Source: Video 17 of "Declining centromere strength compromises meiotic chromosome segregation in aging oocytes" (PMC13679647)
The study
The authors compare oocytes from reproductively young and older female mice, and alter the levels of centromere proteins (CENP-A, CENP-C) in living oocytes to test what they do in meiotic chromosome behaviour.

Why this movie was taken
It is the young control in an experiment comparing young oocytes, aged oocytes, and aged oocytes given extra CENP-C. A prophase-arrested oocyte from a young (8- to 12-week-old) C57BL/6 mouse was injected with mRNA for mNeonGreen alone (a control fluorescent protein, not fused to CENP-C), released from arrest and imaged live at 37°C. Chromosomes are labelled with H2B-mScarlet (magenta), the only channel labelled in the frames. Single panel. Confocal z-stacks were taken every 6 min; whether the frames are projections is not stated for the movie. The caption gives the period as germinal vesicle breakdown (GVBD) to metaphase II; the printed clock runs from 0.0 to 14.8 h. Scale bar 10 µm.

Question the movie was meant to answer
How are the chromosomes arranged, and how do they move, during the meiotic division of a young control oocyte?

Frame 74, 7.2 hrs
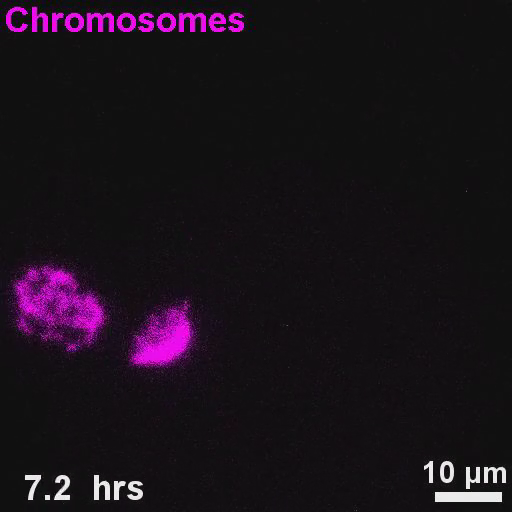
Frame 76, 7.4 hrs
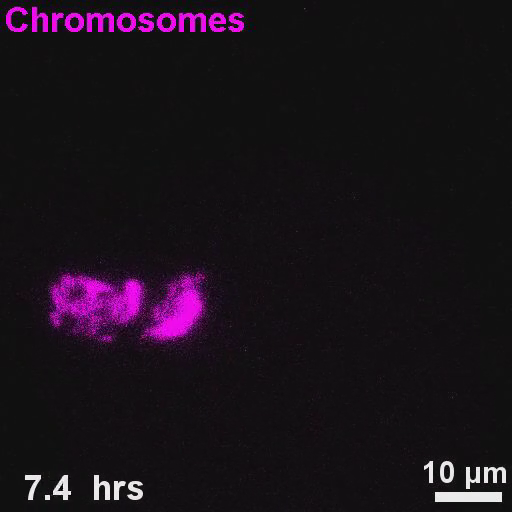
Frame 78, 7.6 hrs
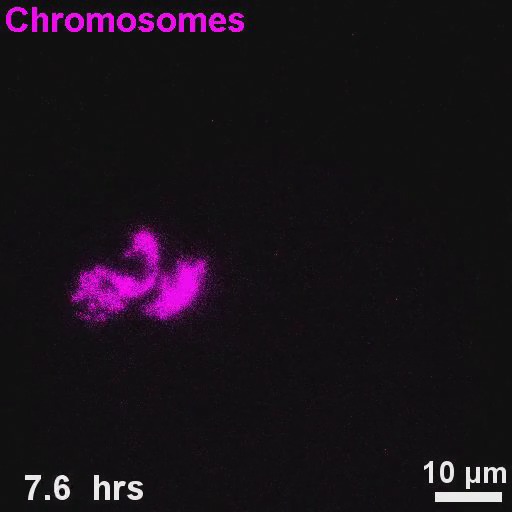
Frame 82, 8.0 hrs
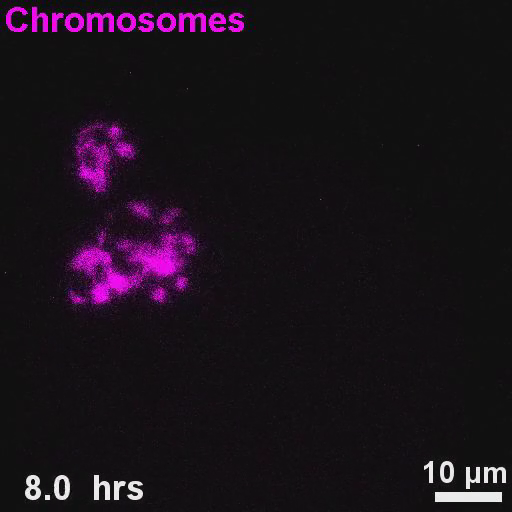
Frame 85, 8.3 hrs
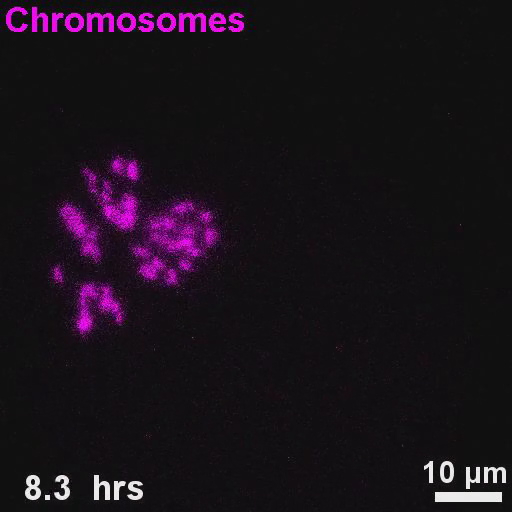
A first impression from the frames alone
The polar-body set is pulled into separate parts within about an hour of anaphase I, as in a second poleward movement. Seen: a dense bar forms on the side of the looser set facing its sister (7.4 h), becomes a curved arm (7.5-7.6 h), and breaks away as a crescent with trails pointing back at the remainder (7.9 h). By 8.0 h it is about 17 µm from the rest; by 8.3 h the set lies in several parts. The arm tip advances up to about 5 µm per 6 min. Known: sister cohesion protection and joint kinetochore orientation are lost after meiosis I. Inference: leftover spindle microtubules in the polar body may pull chromosomes, possibly separating sisters, while the egg's set is held back. Cortical flow, furrow squeezing or polar-body deformation could also do it.

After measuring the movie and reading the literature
A discarded polar-body chromosome set breaks into groups
In one young control mouse egg, the chromosomes discarded into the first polar body broke up into three main groups about an hour after the division while the egg's own set stayed together; a similar scattering was clear in one of five other movies, and what moves the chromosomes is not known.

The cause cannot be settled here: microtubules, membrane and centromeres are unlabelled in this oocyte, and an indirect test in a sister movie did not favour pulling to spindle ends.

What is seen is solid but rare. In this young control, about an hour after anaphase I, the set discarded into the first polar body forms a bar facing the egg, then an arm, which breaks off as a crescent with trailing limbs. The tip advances about 5 µm per 6 min. By frame 89 the polar-body chromatin lies in three main lumps with 44, 29 and 25% of its H2B, and the sums show that the egg did not supply the arm. Spread doubles from 4 to 8 µm rms. The egg set stays grouped.

Among five other movies, scattering is clear in one (v5), unclear in one aged oocyte (v18), and absent in three controls (v3, v7, v15). That makes 2 of 6 oocytes, and 1 of 3 with labelled microtubules.

In v5 the chromosomes scatter over a bent microtubule array about 1.5 h after anaphase I. This makes a microtubule-based cause possible, and the reader's proposal reasonable. But several measurements go against it. During scatter the outer fifth of the array holds 10-21% of the chromatin and 15-19% of the microtubule signal, so chromosomes are not enriched at its ends; one lump usually keeps most of the chromatin; and up to a third of chromosome pixels lie outside the array. Polar bodies in v3 and v15 have arrays without scattering, v3's just as long. Finally, v5's groups come back together by frames 130-142, unlike a completed second anaphase.

A passive cause is nearly as likely. The array in v5 bends as if the cell changes shape. In the main movie the lumps become static and the polar body later loses about 90% of its H2B while the egg loses about 9%, so bleaching is not the reason and degeneration is likely. Still, signal holds for about two hours after the split, and the arm is fast and directed.

The paper does not discuss the polar-body set in the text read; its figures were not available to view, Fig. 6c included. The nearest paper opened, PMC8629431, shows that dyads can bi-orient and split in a meiosis I oocyte. What remains new is a description: in some control polar bodies the chromosomes scatter soon after extrusion, reversibly in one. Sister separation, pulling force and restraint of the egg set are untested. I score it as real and modestly interesting.

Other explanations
1. Passive carriage by polar-body shape change, cortical flow or early fragmentation/degeneration: about 40%. For: v5's array itself bends (solidity 0.86 at frame 94 to 0.66 at 104) as if confined in a curved cell, and its chromosomes follow; main-movie lumps become static and lose about 90% of H2B while the egg loses about 9%. Against: the fast arm with trailing limbs; H2B stays level for about two hours after the split, so failure of the polar body comes later; v5's polar body does not fade (359 to 390). No membrane label.
2. Furrow or midzone squeezing at the egg-facing side: about 10%. For: position of the bar and arm. Against: the crescent moves sideways and far beyond the original set.
3. Artefact (drift, projection overlap, splice): under 5%. Drift moves both sets, H2B bookkeeping assigns the arm to the polar body, and stacks of 70 µm make loss of focus unlikely.
Separately, whether sisters part (anaphase II in the polar body), under either of the first two causes: about 10-15%. Against: three unequal groups, and regathering in v5. No centromere marker, so it cannot be settled.

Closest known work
Nearest opened: PMC8629431 (passages on polar bodies). Dyads placed in meiosis I mouse oocytes bi-orient and split into chromatids at anaphase I. Same: dyads can divide without metaphase II cytoplasm. Different: transferred spindles in an oocyte, not a natural polar body. Left as new: only that the set in an unperturbed first polar body can scatter soon after extrusion, seen in 2 of 6 oocytes.
PMC12436617 (opened, passages): separase control after meiosis I exit; the polar body is a time marker in the passages returned.
PMC8013787 (opened): cohesin deprotection at meiosis II needs APC/C, not tension; its only polar-body mention is as a selection criterion.
PMC3179692 (opened): polar bodies as small cells designed for apoptosis (abstract), no polar-body chromosome movement in the passage returned.
PMC9858517 (abstract opening only): microtubule-dependent scattering of chromatids in eggs after cohesion loss and actin disruption.
From memory, not tested: mouse first polar bodies contain spindle-like microtubules, fragment early, and divide in Mos-null oocytes. Searches for these did not return the primary papers, so absence in print is not established.

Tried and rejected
Egg set as source of the arm: rejected. Saturation: rejected. General bleaching as cause of the late fade: rejected by the egg control. Universal polar-body behaviour: rejected by v3, v7, v15. Simple equal two-way split: not supported. Enrichment of chromosomes at array ends in v5 during scatter: tested, not found (the higher values 0.24-0.36 at frames 112-136 come when the set regathers at one side). H2B conservation in v5: at a high threshold it falls from 286-296 to about 205 and returns to 309; at a low threshold it is 335-392, so the fall is dim pixels, not loss. Automatic spread values for v18 and isolated frames of v3, v7, v15 in a check were discarded because of swapped sets or specks.

